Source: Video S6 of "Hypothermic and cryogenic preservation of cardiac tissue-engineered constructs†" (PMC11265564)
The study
The authors build thin heart-tissue constructs, store them for three days at 4 °C or frozen, rewarm them, and test cell survival and function. Each construct holds about 90% human iPSC-derived cardiomyocytes and 10% human fetal cardiac fibroblasts in a gelatin-collagen hydrogel, supported by a melt-electrowritten polycaprolactone scaffold with hexagonal openings (side 400 µm).

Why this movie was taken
It belongs to a comparison of constructs made with cardiomyocytes of different differentiation ages (day 10, 14 or 21). This construct was probably made with day-14 cells (day 21 if S7) and filmed before any preservation, after seven days of culture. Single bright-field view, no fluorescent marker, so colour carries no label information. Filmed with a camera on a microscope, on a warm plate at 37 °C; the methods state twenty-second recordings. The dark hexagonal network is the scaffold pattern. No clock or scale bar.

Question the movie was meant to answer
Does the unpreserved construct contract, and if so, where and how regularly?

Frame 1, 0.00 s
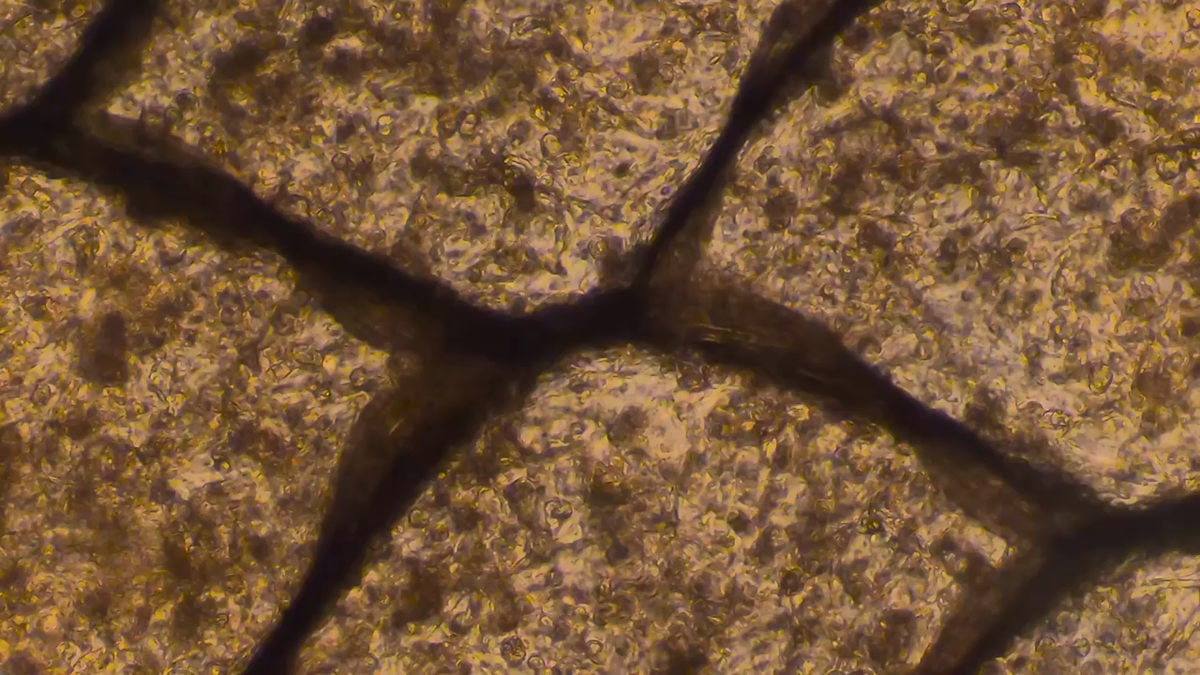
This construct is a thin sheet of engineered human heart tissue: iPSC-derived cardiomyocytes, with about one fetal cardiac fibroblast for every nine of them, held in gelatin-collagen on a flexible polycaprolactone frame. After seven days of culture the cells densely fill the hexagonal openings, as rounded, refractile bodies with some elongated ones between them; bright field cannot tell the two cell types apart. The darker patches are probably thicker cell clumps. Near the fibre junctions, tissue seems to span the corners as webs with fine streaks running along the strut, which may be cells or matrix aligned by tension against the scaffold.

In such immature cardiomyocytes, spontaneous depolarisation, driven by pacemaker currents and calcium cycling, opens L-type channels; sarcoplasmic reticulum calcium release then lets myosin pull on actin. Gap junctions can spread the impulse from cell to cell, while fibroblasts and matrix help carry the force to the scaffold. The movie asks whether that chain works here before any cold storage: whether the tissue beats, whether neighbouring compartments beat together, and how regularly.

For now, the tissue looks packed and continuous, without obvious large gaps. One still cannot show whether it is relaxed or mid-contraction, so this frame serves only as a positional reference.

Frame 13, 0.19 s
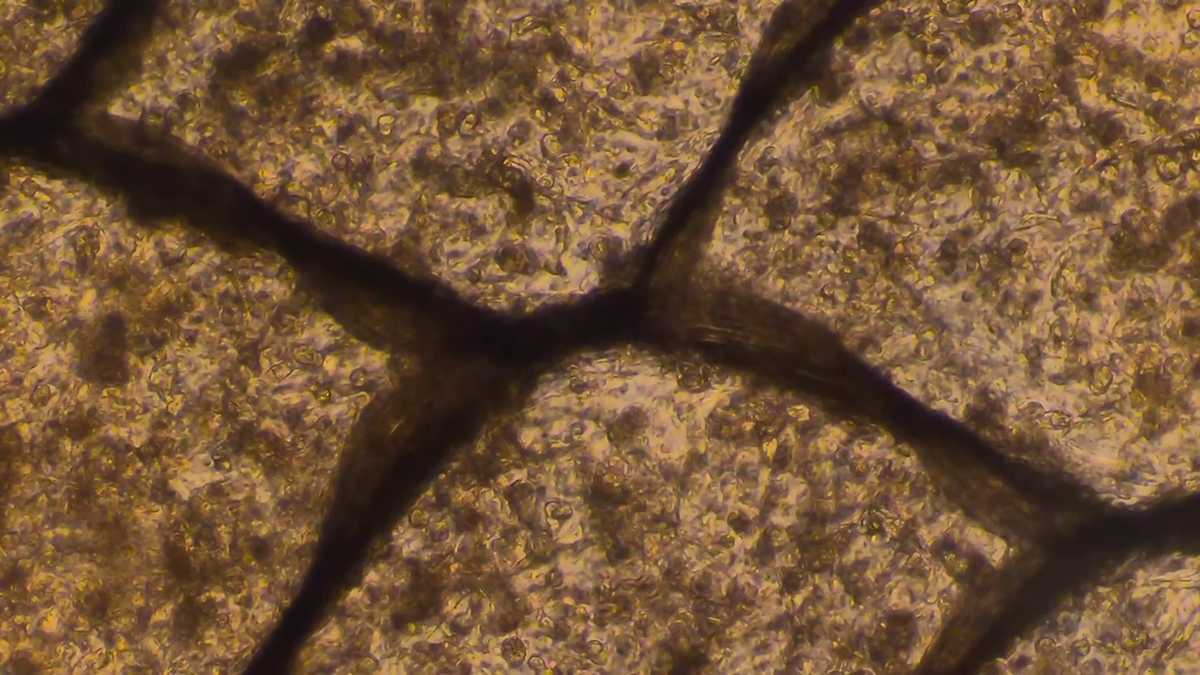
The tissue makes no clear contraction in this fifth of a second. The cells beside the central fibre junction keep their places relative to one another and to the struts, and the streaked webs spanning the corners neither shorten nor bend. A few rounded cells above the junction look slightly different in contrast by the end, which could mean a very small movement out of the focal plane, but image compression could do the same, so I would not count it as the start of a beat.

The simplest reading is that the construct is between beats. In other iPSC-cardiomyocyte tissues, spontaneous beats are often a second or more apart; during that pause calcium is low, few cross-bridges are attached and the membrane drifts slowly toward threshold. A held contraction or electrically silent tissue would also look still, so this interval says nothing yet about viability or rhythm.

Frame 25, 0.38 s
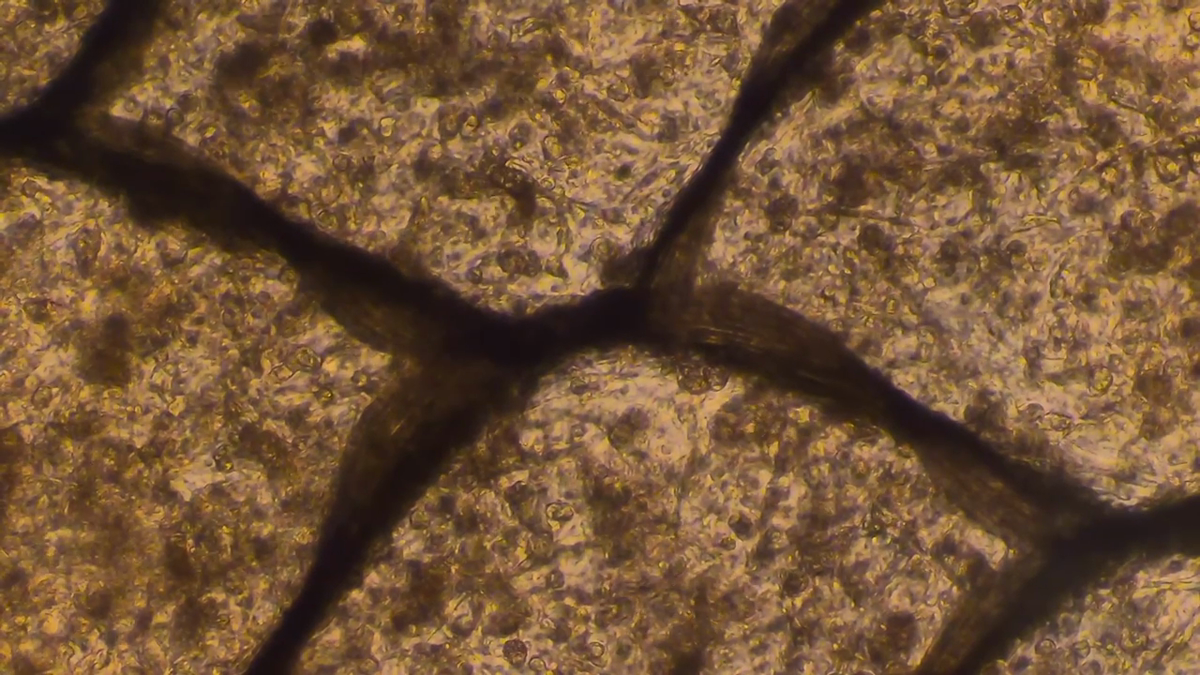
The cardiomyocytes begin a beat, and they do so in all four main compartments around the central junction at nearly the same time. Shortening starts at about 0.2 s and is close to its peak at 0.38 s: cells in the left and right compartments slide toward the middle of the field, those in the upper one press toward the central strut, and the rounded cells just below that strut are drawn away from it into the lower compartment. Relative to the fibres the movement is small, typically 0.5 to 0.8 µm and up to about 2 µm, if the hexagon sides are 400 µm.

The scaffold does not stand still either. Struts and webs ride together by about 1 to 2 µm, mostly toward the lower compartment, so the tissue pulls the whole flexible network and not only its own soft gel.

A rise over about 0.2 s would fit a calcium transient recruiting cross-bridges in immature cells. Near-simultaneous onset suggests gap-junction coupling across the struts, although one beat does not show that, and cells dragged by their neighbours would move with them.

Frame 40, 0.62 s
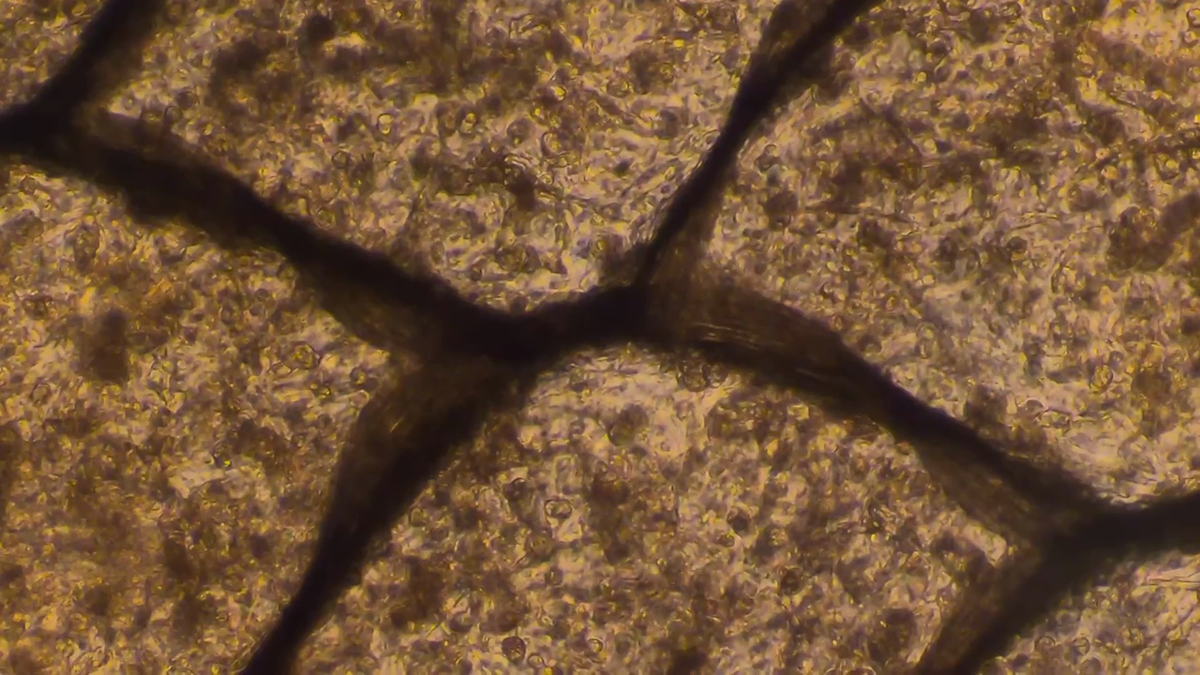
The tissue reaches the peak of its beat at about 0.43 s and then relaxes, having lost half its displacement by about 0.55 s and most of it by 0.62 s. Cells throughout the four compartments reverse their paths together: those under the strut move back toward it, and the clumps in the left and right compartments draw apart again.

This return would fit calcium being pumped back into the sarcoplasmic reticulum or extruded by sodium-calcium exchange, so that cross-bridges detach and the stretched gel recoils. Shortening lasted above half its height for a little under 0.3 s, as reported for single iPSC-cardiomyocytes on soft hydrogel, about 0.27 s at half height (PMC9299844).

The scaffold comes back faster than the cells and overshoots, ending about 1 µm on the opposite side of its resting place, toward the upper compartments. Probably the construct lies loosely enough to rebound, or tissue out of view is pulling the other way. A repeat of the same sequence would separate a heartbeat from a single disturbance.

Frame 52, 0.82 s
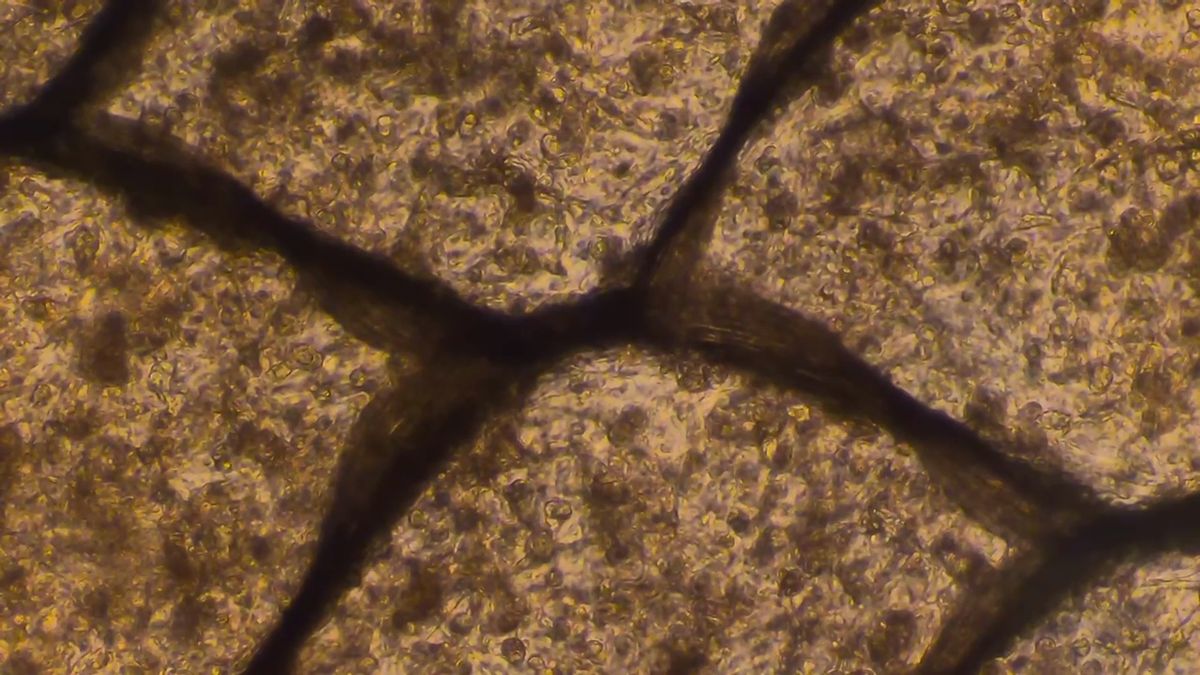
The tissue finishes relaxing and enters its resting phase. The last residual displacement of the cells fades over this fifth of a second, and by 0.82 s they lie where they were at 0.00 s in every compartment, so the movement was a reversible twitch and not a slip or a compaction. The struts and webs, which had overshot toward the upper compartments, reach that extreme at about 0.67 s and drift back to their starting place by 0.82 s.

Shortening and relaxation each took roughly 0.2 s, so one beat occupies about 0.45 s. Now calcium is presumably low and few cross-bridges are attached, while the cardiomyocytes' membranes drift toward the next threshold.

The webs keep their length and streaks, but that does not mean the tissue is slack: fibroblasts and remodelled collagen may hold a constant tension between the fibres that does not rise and fall with each beat. One beat gives no rate.

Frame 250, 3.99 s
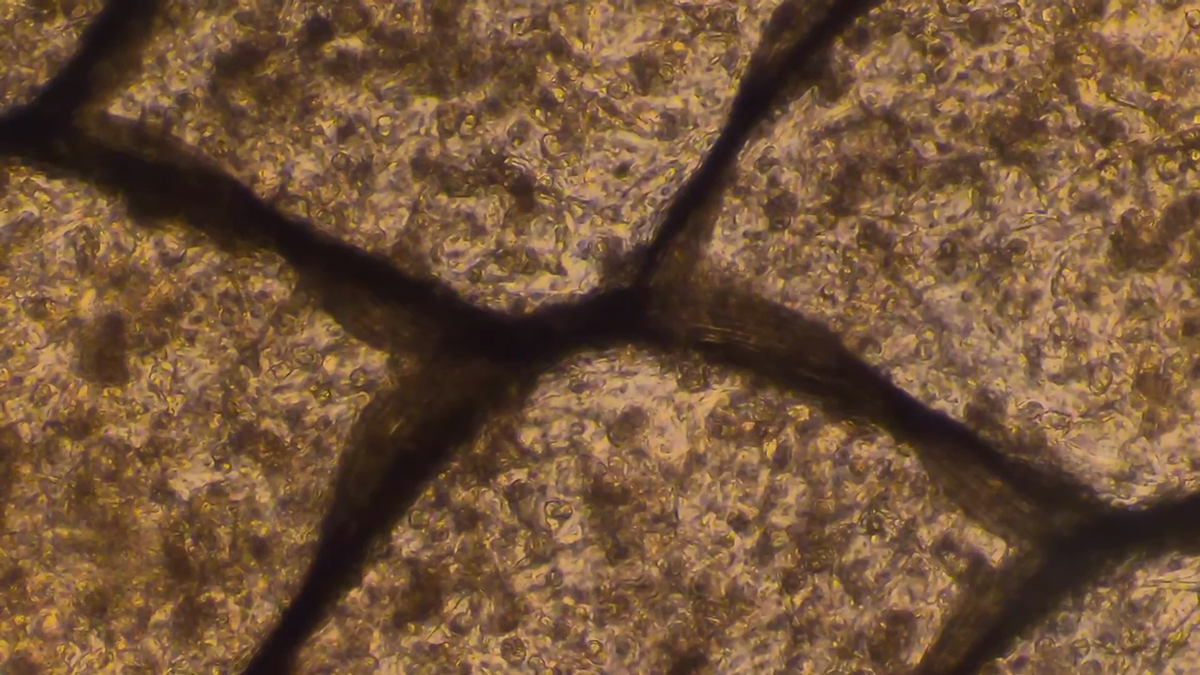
The tissue beats four more times, with peaks at about 1.2, 2.0, 2.8 and 3.6 s, and by 3.99 s it is relaxed again and looks as it did at 0.82 s. Counting the first beat, the intervals are all close to 0.8 s, about 75 beats per minute, with none missed. Other human engineered heart tissues beat spontaneously at 40 to 70 per minute (PMC3197640), so this one is slightly faster.

Each beat repeats the same sequence: cells in the upper, lower, left and right compartments are displaced together, the struts are carried a micrometre or so toward the lower compartment, and both return, the struts overshooting before they settle. Such a steady interval suggests one dominant group of spontaneously depolarising cardiomyocytes driving the rest.

The shared timing across the fibres is what electrical coupling would produce. Passive pulling alone is less likely, because cells draw together by up to a few per cent in some patches inside a compartment while the surrounding frame changes far less.

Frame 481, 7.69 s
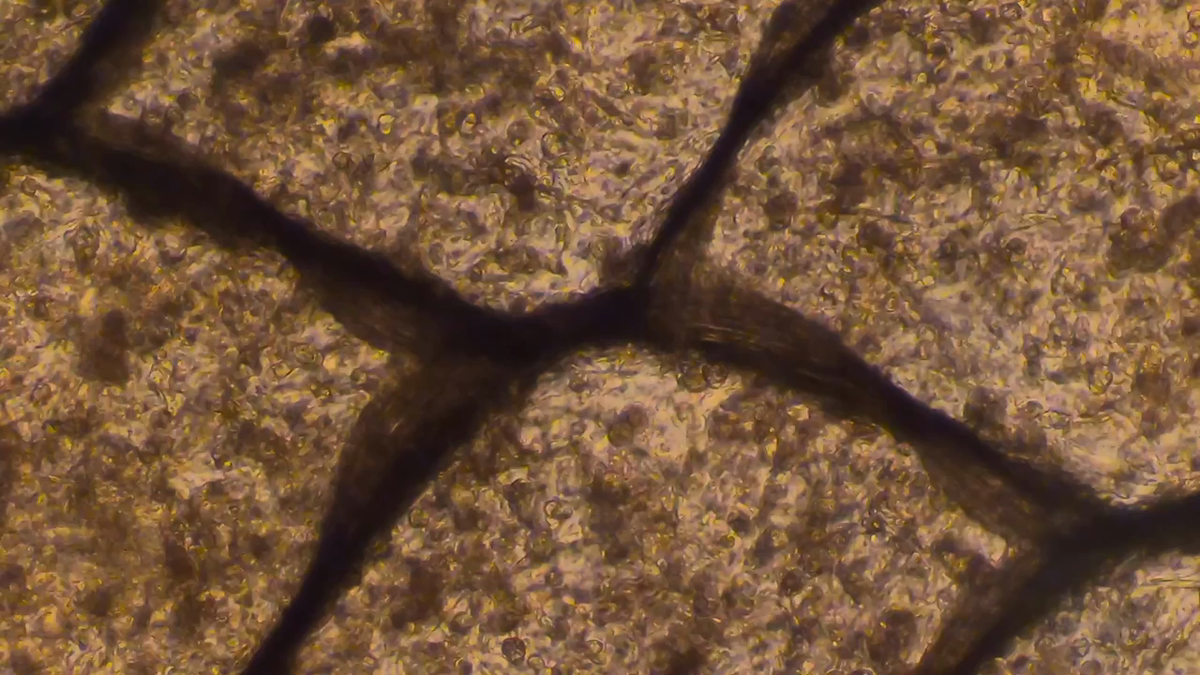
The tissue keeps its rhythm, beating five times with peaks near 4.4, 5.2, 6.0, 6.8 and 7.6 s. The current moment, 7.69 s, falls in mid-relaxation, about 0.1 s past the last peak: roughly half of the cells' displacement is still present, while the struts have already swung back past their resting place.

The interval remains close to 0.8 s, so neither the rate nor the timing of individual beats has drifted. Beat size is also steady, which suggests that calcium cycling recovers fully between contractions; alternating strong and weak beats, a sign of incomplete recovery, do not appear.

The same cells return to the same places after each beat in all four compartments, and the webs and clumps keep their arrangement. The construct is therefore working repeatedly without detaching or compacting. Bright field shows that the compartments move together, but it cannot show in which one the impulse starts.

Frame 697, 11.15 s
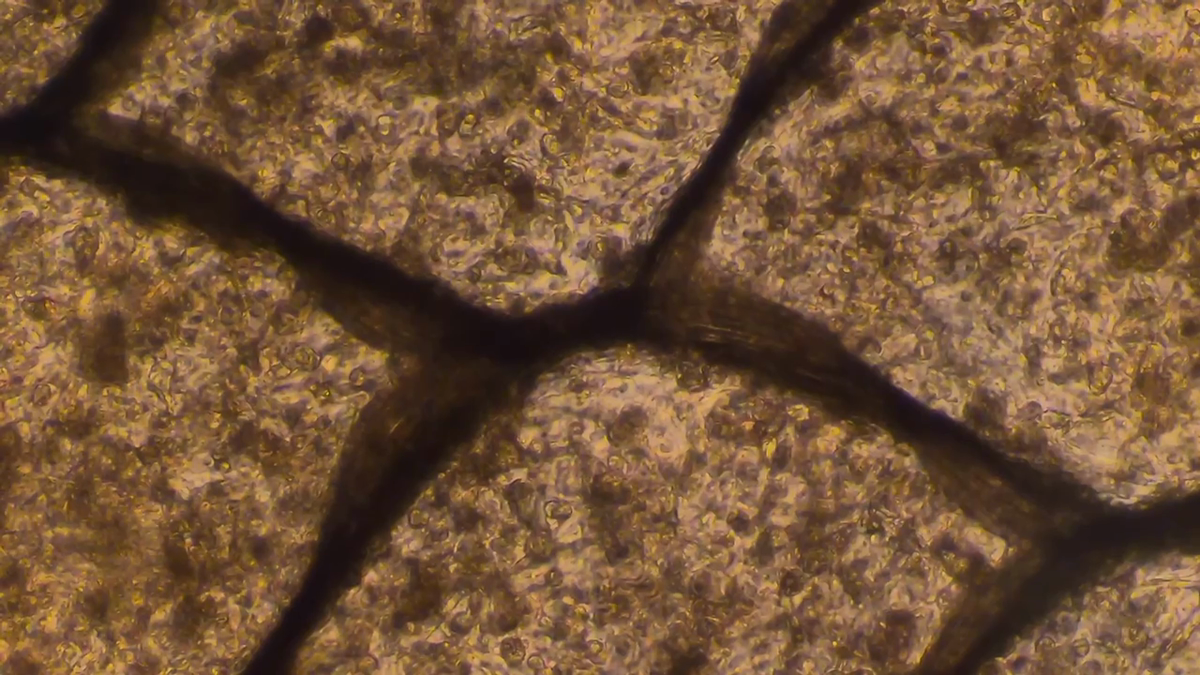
The tissue beats four more times, with peaks near 8.4, 9.2, 10.0 and 10.8 s, and is relaxed at 11.15 s. The last of these begins at about 10.55 s, with the rounded cells under the strut, the clump across the fibre and cells in the farther compartments all displaced, then back in place by about 11.1 s. The interval is still 0.8 s and no beat is missed or added.

The movement is easy to overlook because cells shift by only a micrometre or so against a stiff fibre frame. Immature sarcomeres pulling in different directions in a soft gel would be expected to shorten little: neighbouring patches draw together and stretch, so much of the local work partly cancels out.

The packed cells and anchored webs have neither pulled away nor compacted since 7.69 s, so attachment withstands the repeated load.

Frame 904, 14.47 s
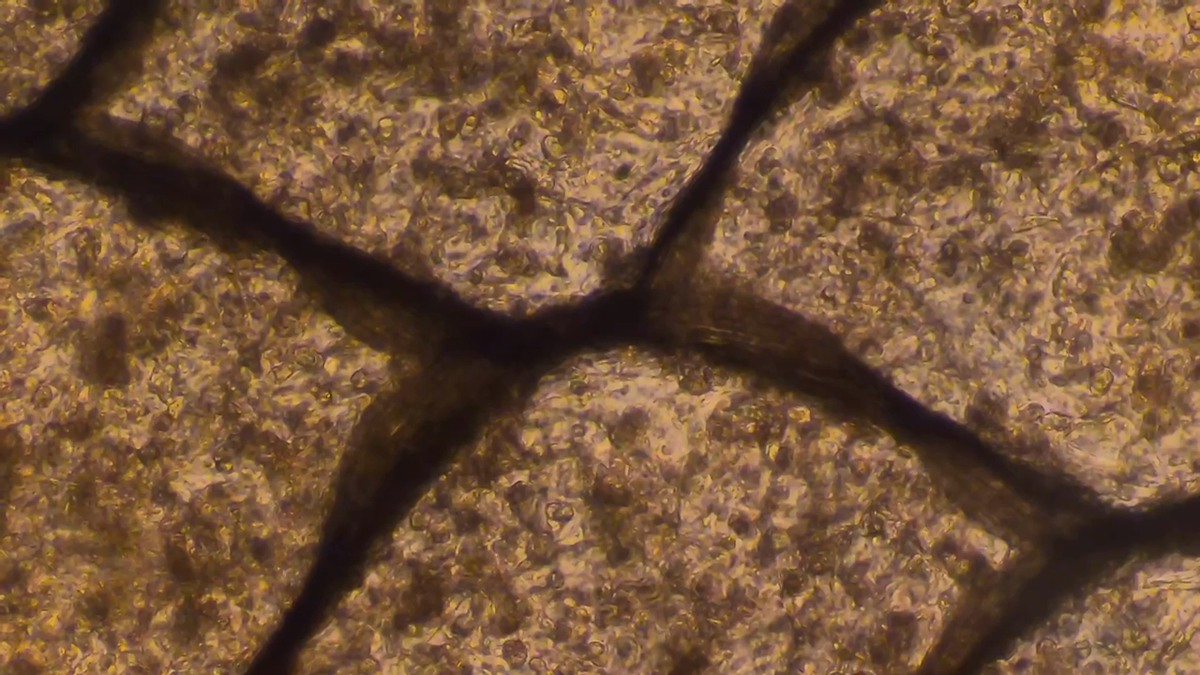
The tissue contracts four more times, with peaks near 11.6, 12.4, 13.2 and 14.0 s, each followed by full relaxation. In the last beat the cells start to move at about 13.75 s, peak near 13.96 s and are close to rest by 14.2 s, so shortening and relaxation again take about 0.2 s each. The interval stays at 0.8 s.

Relaxation as quick as shortening, with no lingering displacement at this rate, suggests that calcium is cleared well before the next beat. Cells on both sides of the struts move together as before, and the struts follow by a micrometre or two.

From about 14.35 s something different happens: cells, webs and struts begin to shiver as one body, and at 14.47 s the whole field is displaced by nearly 2 µm toward the lower right while the cells keep their spacing to the fibres. The cardiomyocytes are at rest at that moment, so this is probably a disturbance of the dish and not a beat.

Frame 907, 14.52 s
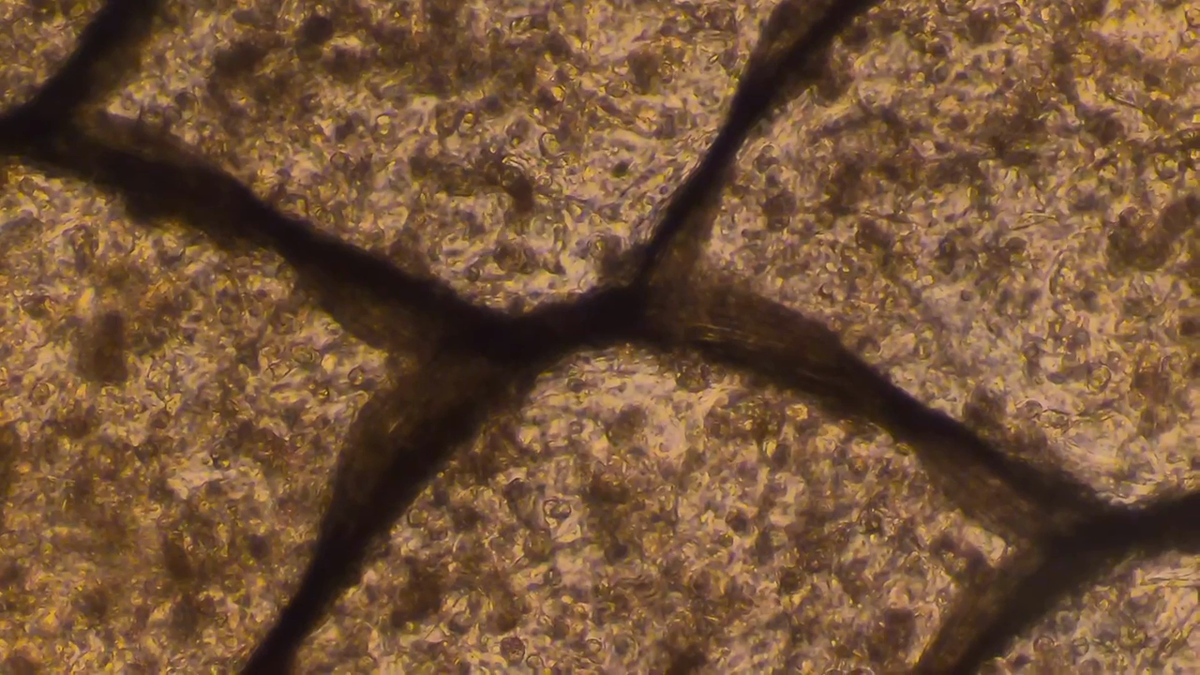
The construct jumps as a unit toward the upper-left compartment, by about 3 µm in about 0.05 s if the hexagon sides are 400 µm, while its cells remain relaxed. Cells on both sides of the central junction, the streaked web and the struts all move by the same amount, the rounded cells under the strut keep their spacing to it, and nothing shortens locally.

A contraction is an unlikely cause. In every beat so far the cells have shifted relative to the fibres, and the network has first been carried toward the lower compartment, over about 0.2 s; this jump is faster, rigid and in the other direction. It also reverses the shift seen at 14.47 s, as a vibration would, so a knock to the stage, dish or camera is the best explanation.

The previous beat peaked at about 13.96 s, so with an interval of 0.8 s the next one should begin about now, with cells moving against the fibres.

